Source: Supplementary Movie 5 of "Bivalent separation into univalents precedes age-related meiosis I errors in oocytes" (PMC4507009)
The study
The authors film live mouse oocytes through meiosis I, track all kinetochores (KTs) in 3D, and ask how chromosome segregation errors arise with maternal age.

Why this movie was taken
It is a reference for how univalents (homologous chromosomes not joined as a bivalent) move. The oocyte is from a young (2-month-old) Sycp3-/- mouse (C57BL/6 background), in which a synaptonemal complex defect generates univalents. It expresses 2mEGFP-CENP-C (KTs, green) and H2B-mCherry (chromosomes, shown in blue), reconstructed in 3D. Left: fluorescence with tracking overlay, black background. Right: apparently the tracking alone, white background. Spheres are KT positions; lines connect homologous KTs; red and purple spheres and lines are KT positions and trajectories of univalents. The yellow lines on the left are not explained. Methods give 17 confocal sections 1.5 µm apart, every 3 min. The clock is time after nuclear envelope breakdown (hh:mm), from -0:05 to 08:38. Grid unit 5 µm.

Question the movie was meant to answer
How do the KTs of univalents move during meiosis I compared with those of bivalents, and where do they go at anaphase I?

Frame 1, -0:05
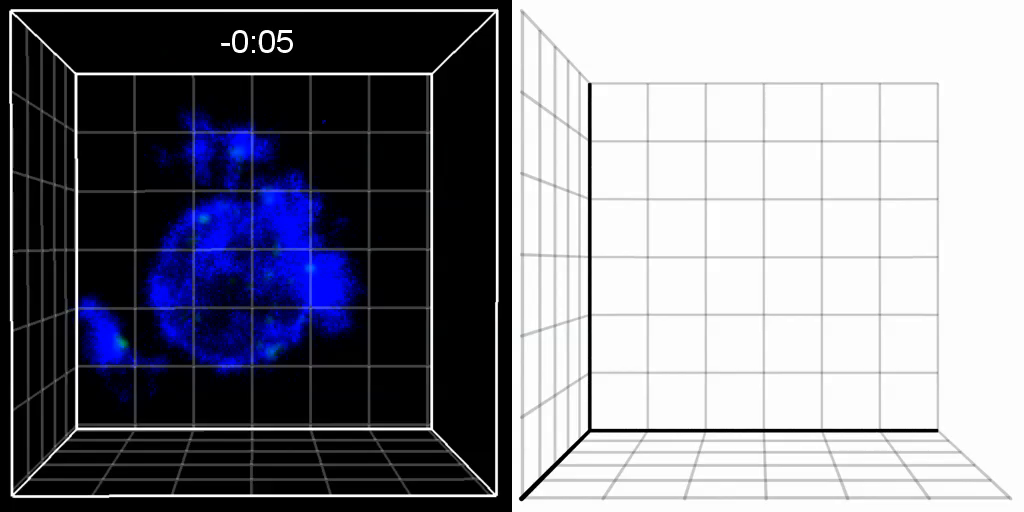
This mouse oocyte is about to leave its long prophase I arrest and begin the division that separates homologous chromosomes. Normally, crossovers and sister-chromatid cohesion hold each homologous pair together as a bivalent. The paired sister kinetochores of each homologue act as one unit, so the two homologues are pulled toward opposite poles and tension stabilises their attachments. SYCP3 is part of the chromosome axis and synaptonemal complex. Without it, some homologues lack crossovers and enter division as univalents, with no partner to pull against. The movie asks whether such a univalent settles or wanders on the spindle, and whether at anaphase I it goes whole to one pole or splits its sisters.

Five minutes before envelope breakdown, the H2B-labelled chromatin forms a shell roughly 14 µm across around a darker centre, with thicker masses on one flank and separate clumps farther out. The dark centre is probably the nucleolus, since fully grown oocytes typically gather chromatin around it. CENP-C marks a few faint kinetochores along the shell and on outlying clumps, so they are still scattered, as expected before spindle microtubules reach them. Individual chromosomes cannot be resolved and no tracks are drawn, so bivalents and univalents cannot yet be told apart.

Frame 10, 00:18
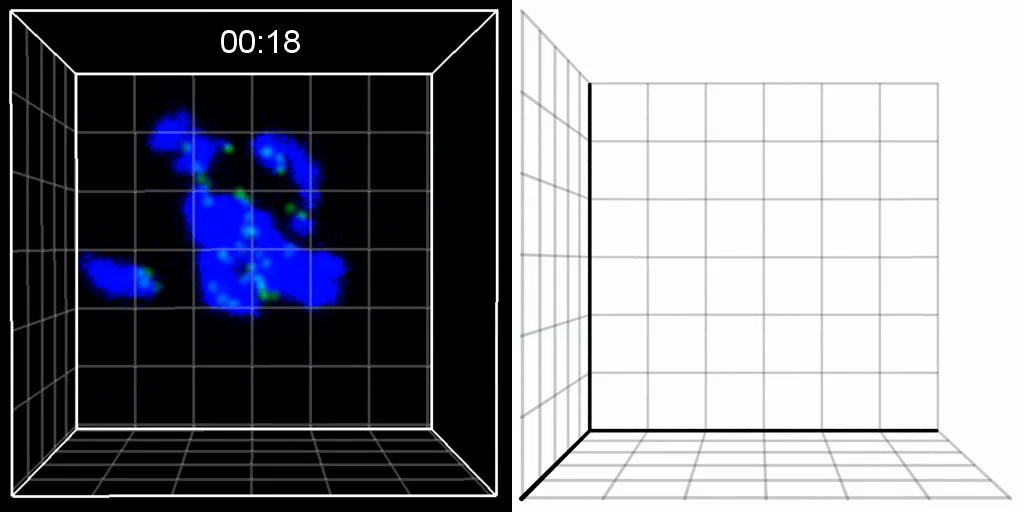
The oocyte has passed envelope breakdown and its chromosomes are condensing and beginning to spread. The fastest change comes first: between -0:05 and 00:00 the chromatin shell collapses into a compact mass and its dark centre disappears. This fits nucleolar disassembly and the loss of nuclear support, and strengthens the earlier reading of that centre as the nucleolus.

The chromosomes then rearrange more slowly. From about 00:05 a gap opens between the main mass and the chromosomes above it, while the outlying body drifts slightly farther away. CENP-C foci become sharper and more numerous, probably as clustered centromeres separate, and several now sit at chromatin edges lining the gap. In other mouse oocytes, early microtubules push chromosomes outward with kinetochores facing in; that probably begins here, though microtubules are unlabelled. The outlying body's single focus resolves into at least two, which could be homologous kinetochores. Without tracks, univalents remain unidentified.

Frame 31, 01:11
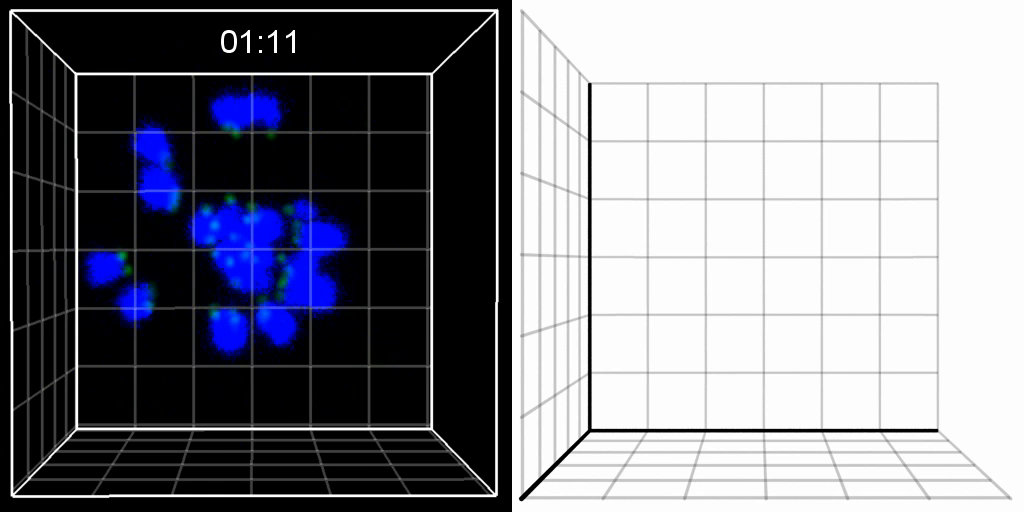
The oocyte's chromosomes are resolving into separate, compact bodies arranged around a shared centre with their kinetochores facing inward. Over these 53 minutes, condensation shortens and rounds the chromatin: the curved upper body becomes a stubby bar, and the main mass splits into lobes. CENP-C foci now line the inner edges of the peripheral bodies on nearly every side. This strengthens the earlier reading that a growing central ball of microtubules pushes chromosome arms outward while engaging kinetochores mostly from the side, though the microtubules remain unseen. The central cluster, with foci across its face, may be chromosomes above or below that ball, overlapping in this view.

Separation is gradual, with distinct partings. The outlying body divides between 00:53 and 01:01, each half keeping about two foci, so it held more than the single homologous pair suggested earlier. Two bivalents seem likeliest, but two univalents with resolved sister kinetochores would look similar. The upper-left pair then clears the central cluster by 01:11.

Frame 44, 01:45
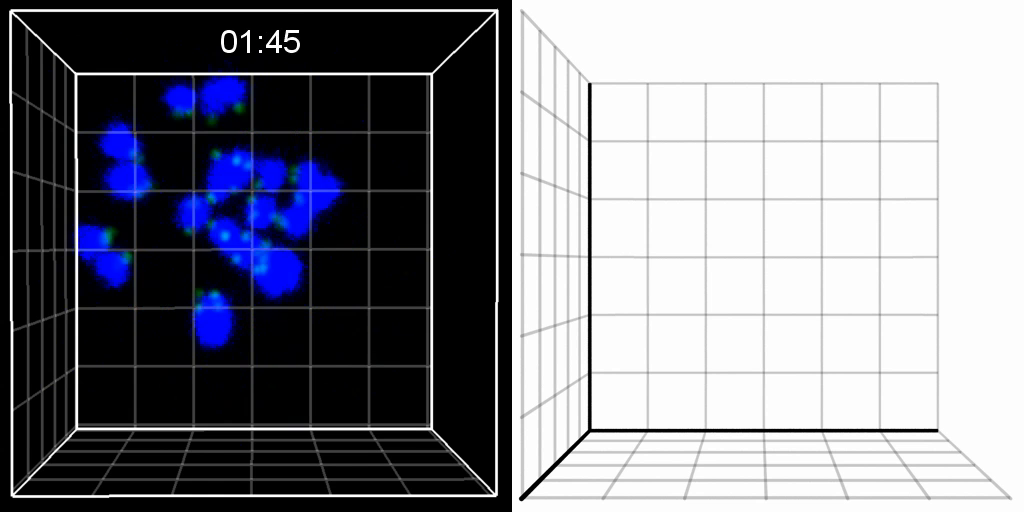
The oocyte is clearing chromosomes from over the centre of its forming spindle, while those already at the periphery keep their kinetochores facing inward. From about 01:34 the central cluster loosens: dark gaps open within it, lined by CENP-C foci, and one chromosome body moves free on the cluster's left flank. This supports the earlier guess that these chromosomes overlapped the microtubule ball. In other mouse oocytes, they are pushed outward into a belt around the spindle's middle; that probably begins here, though the spindle remains unseen.

The upper bar parts between 01:27 and 01:34 into a smaller and a larger body, both with inward-facing foci. The smaller could be a univalent, but overlap or orientation could mislead. The two left outliers instead draw together and touch by 01:40, so being neighbours does not prove pairing. By 01:45 the whole set has shifted together, suggesting movement of the spindle or oocyte rather than of individual chromosomes.

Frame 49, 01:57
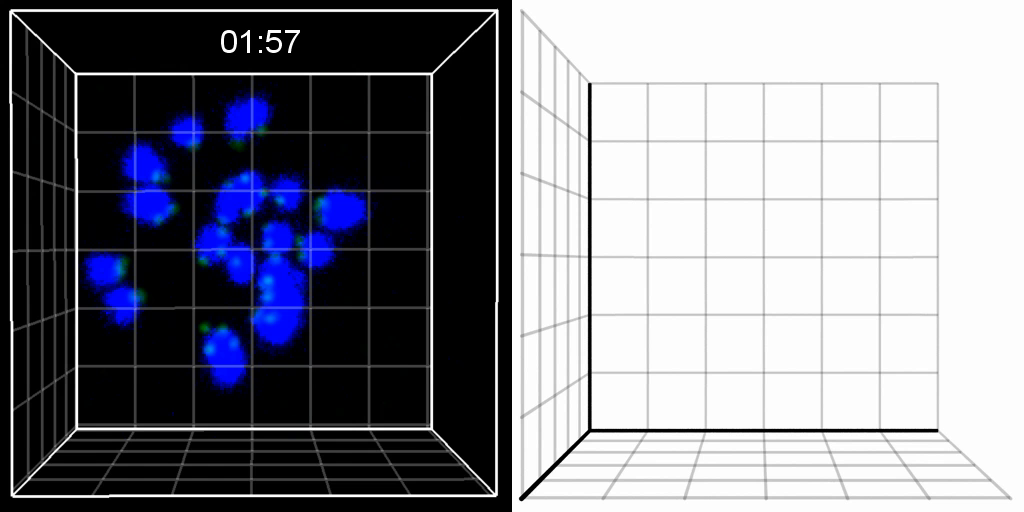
The oocyte keeps spreading its chromosomes off one another, and more of them now stand alone with kinetochores turned toward the interior. On the right flank, the elongated mass parts between 01:45 and 01:50 into a larger outer body and a smaller one, each with CENP-C foci on its inward side. The lower chromosomes swing from a diagonal chain into an upright stack by 01:57, with foci along its inner edge, while the space among the central bodies widens. This fits continued outward pushing on arms by the unseen microtubules, with kinetochores staying engaged inside.

The two left outliers separate again by 01:57, so their contact was temporary or only overlap in this view. The whole set reverses its drift after about 01:50, moving several micrometres together, which again points to spindle or oocyte movement. About 16 bodies are distinguishable, fewer than the 20 homologous pairs of a mouse, so overlap still hides chromosomes and size alone cannot identify univalents.

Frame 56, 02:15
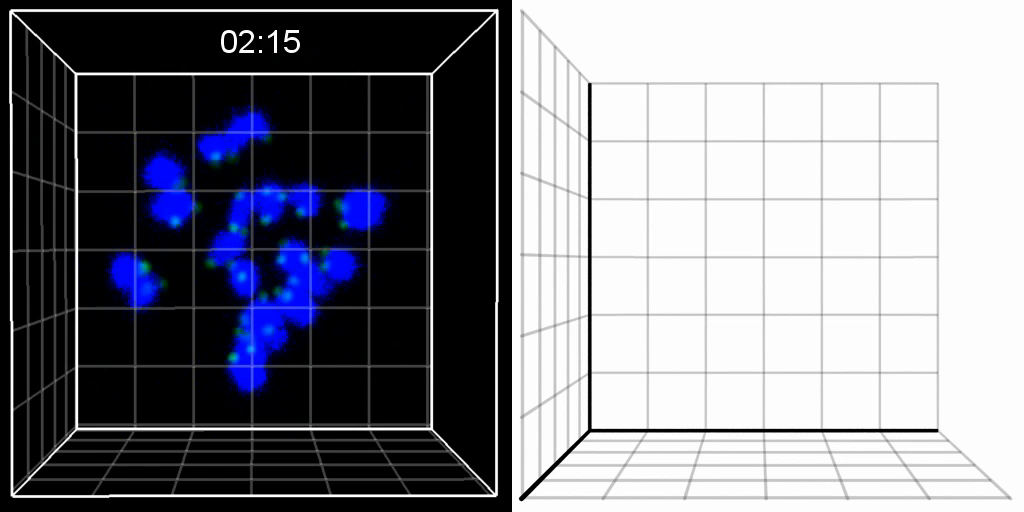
The oocyte's chromosomes are shifting from simple dispersal toward lining up beside one another, probably as the early spindle gathers them into the belt described in other mouse oocytes. A chromosome body leaves the lower end of the right-hand stack and meets the lowest body by about 02:08, forming a chain with CENP-C foci along its inward side. The small upper chromosome closes on its larger neighbour, and they touch by 02:15. Meanwhile the upper central mass opens into an elongated body and a rounder one with several foci, widening the gap below it. Microtubules sliding chromosomes sideways would explain this, though overlap in depth could mimic some contacts.

The two left outliers touch again by 02:00 and stay together, so their brief parting at 01:57 no longer argues against a link; they could be homologues or just neighbours. Untracked kinetochores still leave univalents unidentified, and contact alone cannot reveal pairing.

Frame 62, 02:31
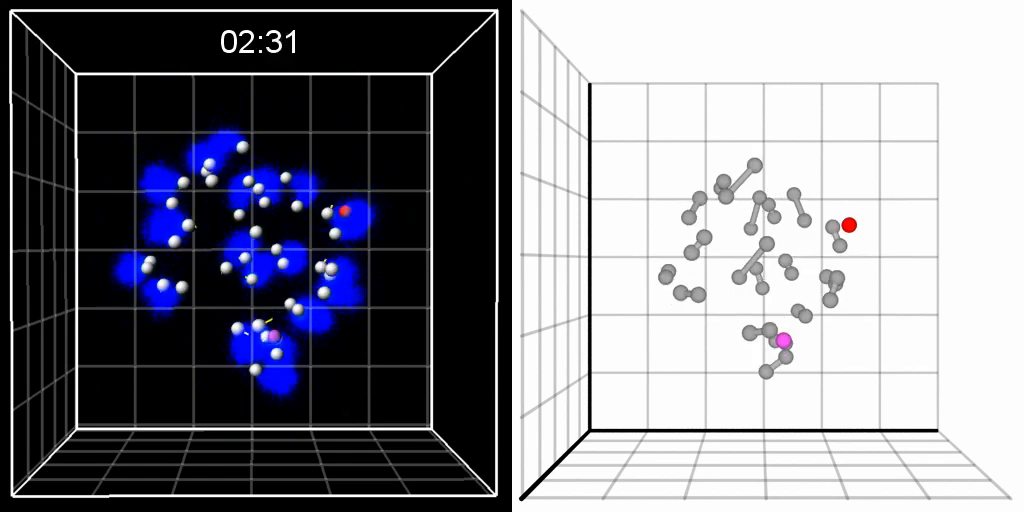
The oocyte is carrying at least two univalents among its bivalents, and tracking that starts at 02:28 now identifies them. One lies on the outer right flank beside a bivalent; the other sits in the lower stack among several bivalents. If they are homologues, as seems likely, they are roughly 11 µm apart in this view, so no physical link holds them together. Each already mixes with bivalents, so position does not yet set it apart.

Links between homologous kinetochores point in many directions and span about 1 to 4 µm in projection, suggesting that bivalents do not yet share a spindle axis. Meanwhile the chromosomes form a rounder ring: the upper pair moves inward, and the right-hand chain parts from the lower stack by 02:28. This fits continued belt formation, although some bodies remain central.

The two lower-left outliers each carry their own linked pair, so they are separate bivalents, not homologues. The small upper chromosome suspected earlier is not marked as a univalent.

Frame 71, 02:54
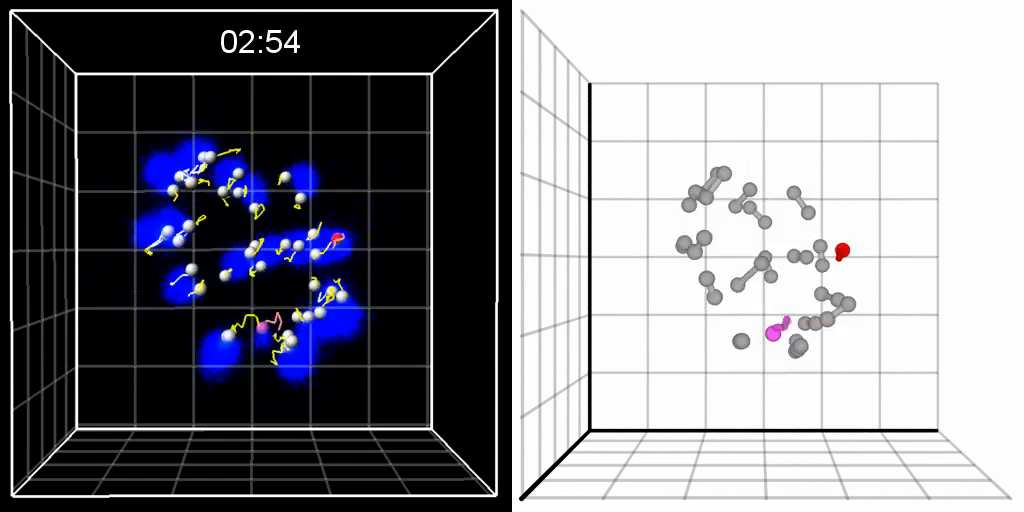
The oocyte is still rearranging its chromosomes, and the two univalents now move differently from each other, though neither stands out from the bivalents. The right-flank univalent slides about 2 µm toward the lower chromosomes, mostly between 02:33 and 02:39, then slows. Its neighbouring bivalent travels alongside while the upper-right bivalent barely moves, so shared microtubules probably carry the pair, rather than whole-spindle drift. Both then line up with the central chromosomes in a bar, although overlap in depth could contribute.

The lower univalent moves inward until about 02:46, then reverses. By 02:54 two neighbouring bivalents have parted around it, exposing a small chromatin body beneath its kinetochore, as expected of a single homologue. Its reversal suggests changing, unstable attachments, but nearby bivalents also change course. The lower-left bivalent's kinetochores now nearly overlap, probably because it has turned along the line of sight. Links still point in many directions, so shared alignment between opposite poles is not yet evident.

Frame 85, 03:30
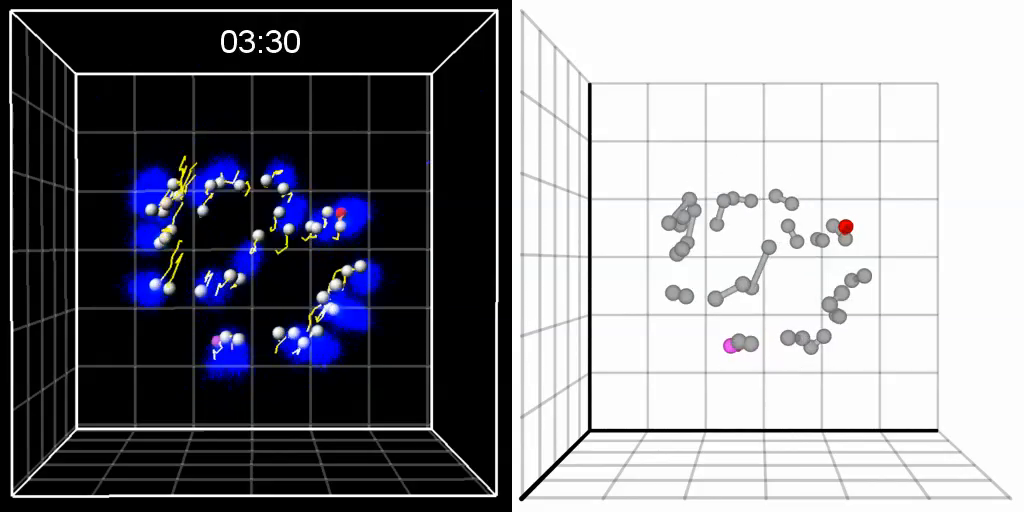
The oocyte's two univalents move farther apart, showing again that no homologue link restrains them: their projected separation grows from about 9 to 14 µm. The lower one travels quickly toward the lower-left bivalent until about 03:07, pauses beside it, then passes to its far side by 03:30. The right-flank univalent stays with its bivalent neighbour and drifts up with it. Lateral or changing microtubule attachments could explain both behaviours, so a univalent need not be especially mobile.

Bivalents also remain mobile. Between 03:17 and 03:25, the left mass splits into two bodies, one joining the upper-left group and one moving away. After 03:17, left-flank kinetochores descend while many right-flank ones rise, suggesting partial spindle rotation, though the lower-left bivalent barely follows. One central bivalent's kinetochores separate gradually from about 2.7 to 3.8 µm, perhaps under opposing pull, though turning into the viewing plane would look similar. Links still lack a common direction, so full biorientation is not evident.

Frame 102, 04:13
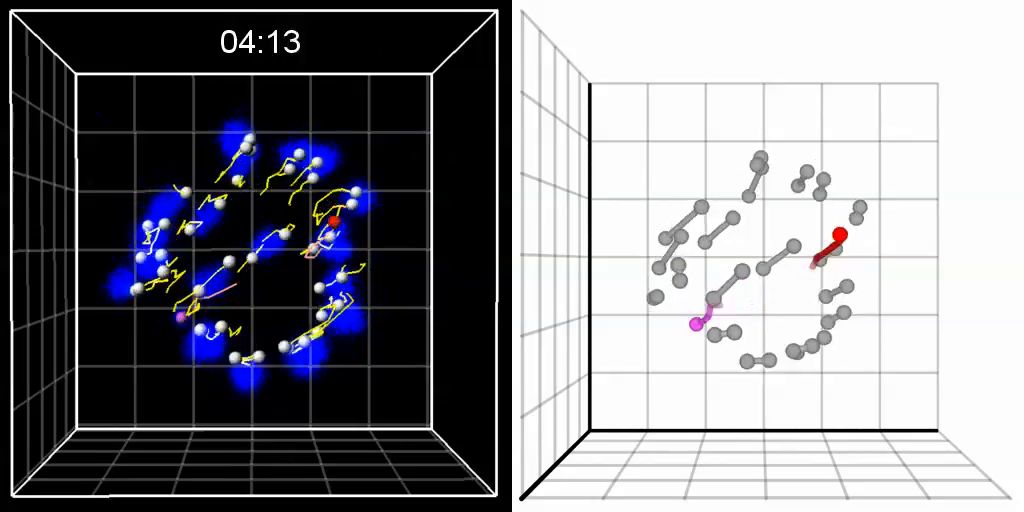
The oocyte's bivalents now appear to be gaining a shared spindle axis, and both univalents move along it without a partner to hold them. Until about 03:50 links still point variously. By 04:06, and more clearly at 04:13, most left-flank and central bivalents run roughly parallel, with kinetochores up to about 4 µm apart in projection. This probably reflects a bipolar spindle putting them under opposing pull, although several lower bivalents remain short or oblique.

The lower univalent leaves its bivalent companion by 03:45, moves into the ring's interior by 03:55–03:58, doubles back to the left flank by 04:06, then continues outward. It travels steadily at roughly 0.5 µm/min, covering several micrometres each way while most bivalents stay near their places, suggesting attachments that form and fail without balancing tension. The right-flank univalent stays put until about 03:50, slips inward, then reverses outward along the axis after 04:06. It is therefore less settled than it seemed. The two approach to about 7 µm, then part to about 15 µm, as unlinked homologues can.

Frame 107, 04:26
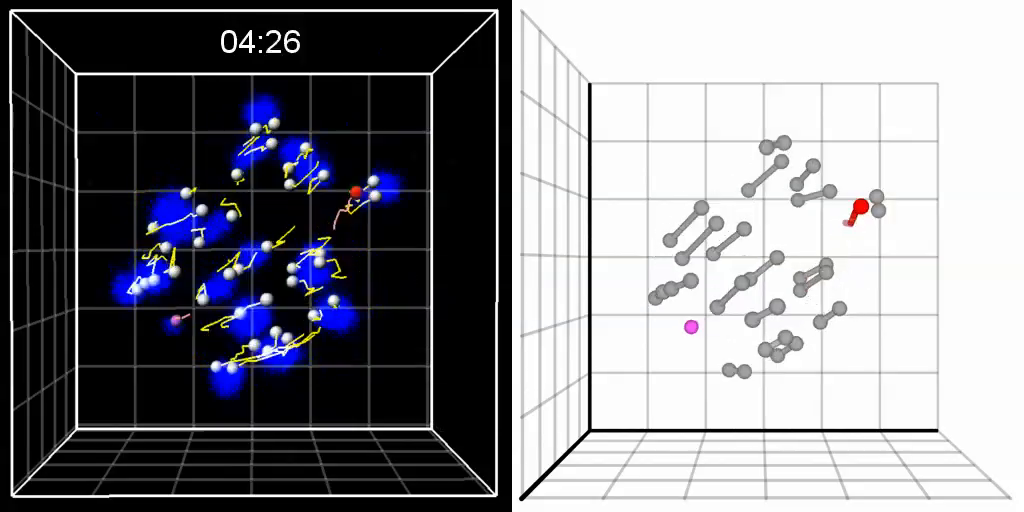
The oocyte is extending bipolar alignment to more of its bivalents, while its two univalents now sit toward opposite ends of the same apparent axis. By 04:26 most of the lower and right-flank bivalents lie roughly parallel to the left and central ones. One lower bivalent moves inward and its kinetochores spread from about 1.7 to 2.5 µm, as expected if opposing pull is building, though turning into view could contribute. Other lower bivalents slide along the margin first, probably on lateral attachments.

The right-flank univalent moves about 3 µm outward, fastest before about 04:18, then slows beside a bivalent that continues outward with its kinetochores still close together and off-axis. That bivalent is probably not yet bioriented. The other univalent barely moves, its small chromatin body now exposed, so its earlier darting has paused. Their projected separation reaches about 18 µm. Each is probably held mainly by one pole, but poles and microtubules remain unseen.

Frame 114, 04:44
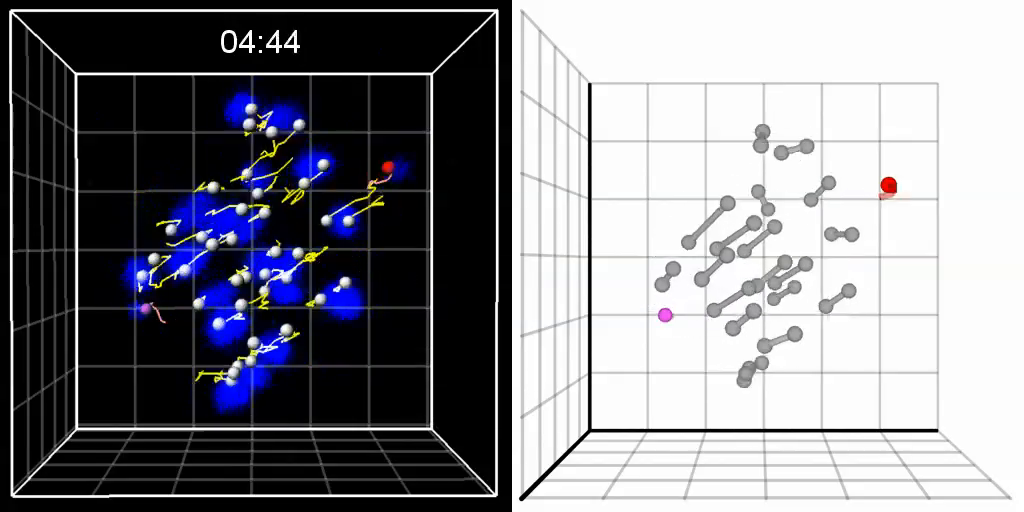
The oocyte is gathering outlying bivalents toward the spindle's middle while its two univalents move the opposite way, toward opposite ends of the apparent axis. The right-flank univalent travels about 3 µm outward and the other about 2.5 µm; both slow by about 04:39, some 22 µm apart. The right-flank univalent's bivalent neighbour instead reverses after about 04:31 and comes inward roughly 4 µm. One of the two stacked left-flank bivalents also slides inward, its kinetochores spreading from about 1.9 to 3 µm, probably as opposing pull builds. Lacking a partner attached to the other pole, a univalent cannot balance pull this way. Yet its exposed chromatin lies slightly outward of its kinetochore, so arm forces may contribute.

Biorientation is not simply accumulating: one aligned upper bivalent shortens from about 3.7 to 2 µm by 04:39, and several upper links remain off-axis. Detachment and re-attachment could explain this, as could turning in depth.

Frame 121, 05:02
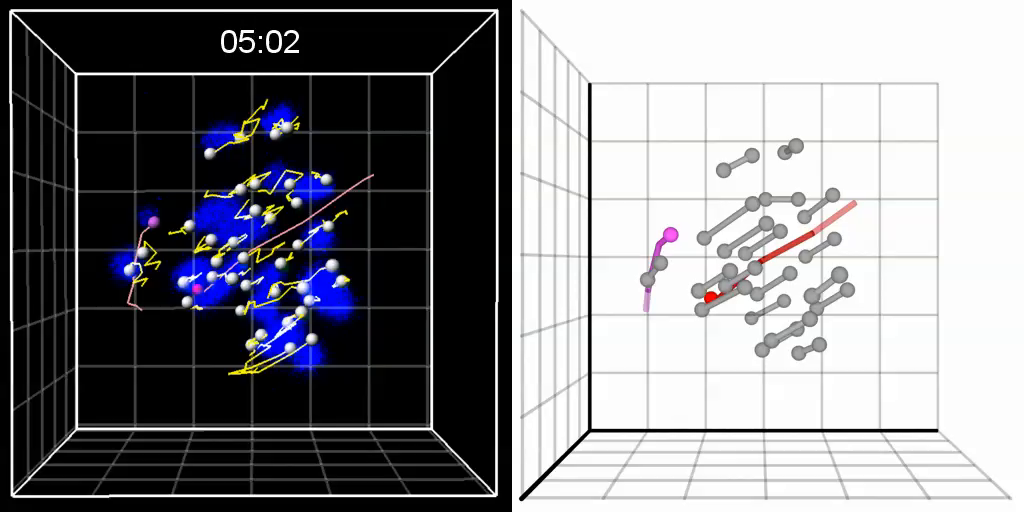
The oocyte's two univalents abandon their stand-off as the right-flank one crosses the spindle to the other's side. Until 04:52 it creeps about 3 µm inward, its small chromatin body behind its kinetochore. It then races about 15 µm along the apparent axis at nearly 2 µm/min, passes between bivalents without a lasting stop, and slows sharply after 05:00 among the kinetochores at the plate's far margin. A kinetochore-led run like this suggests detachment from one pole and capture by the opposite one, by shortening microtubules or motor transport. Its earlier hold on one pole was therefore temporary.

The other univalent pauses, then after 04:52 travels about 7 µm sideways past the left-end bivalent, so it stays at its end. The homologues are now about 6.5 µm apart in projection; segregation from this arrangement could send both to one pole.

Meanwhile the former right-flank neighbour aligns and stretches from about 1.9 to 2.9 µm, probably bioriented now, while the left-end bivalent stays short and off-axis.

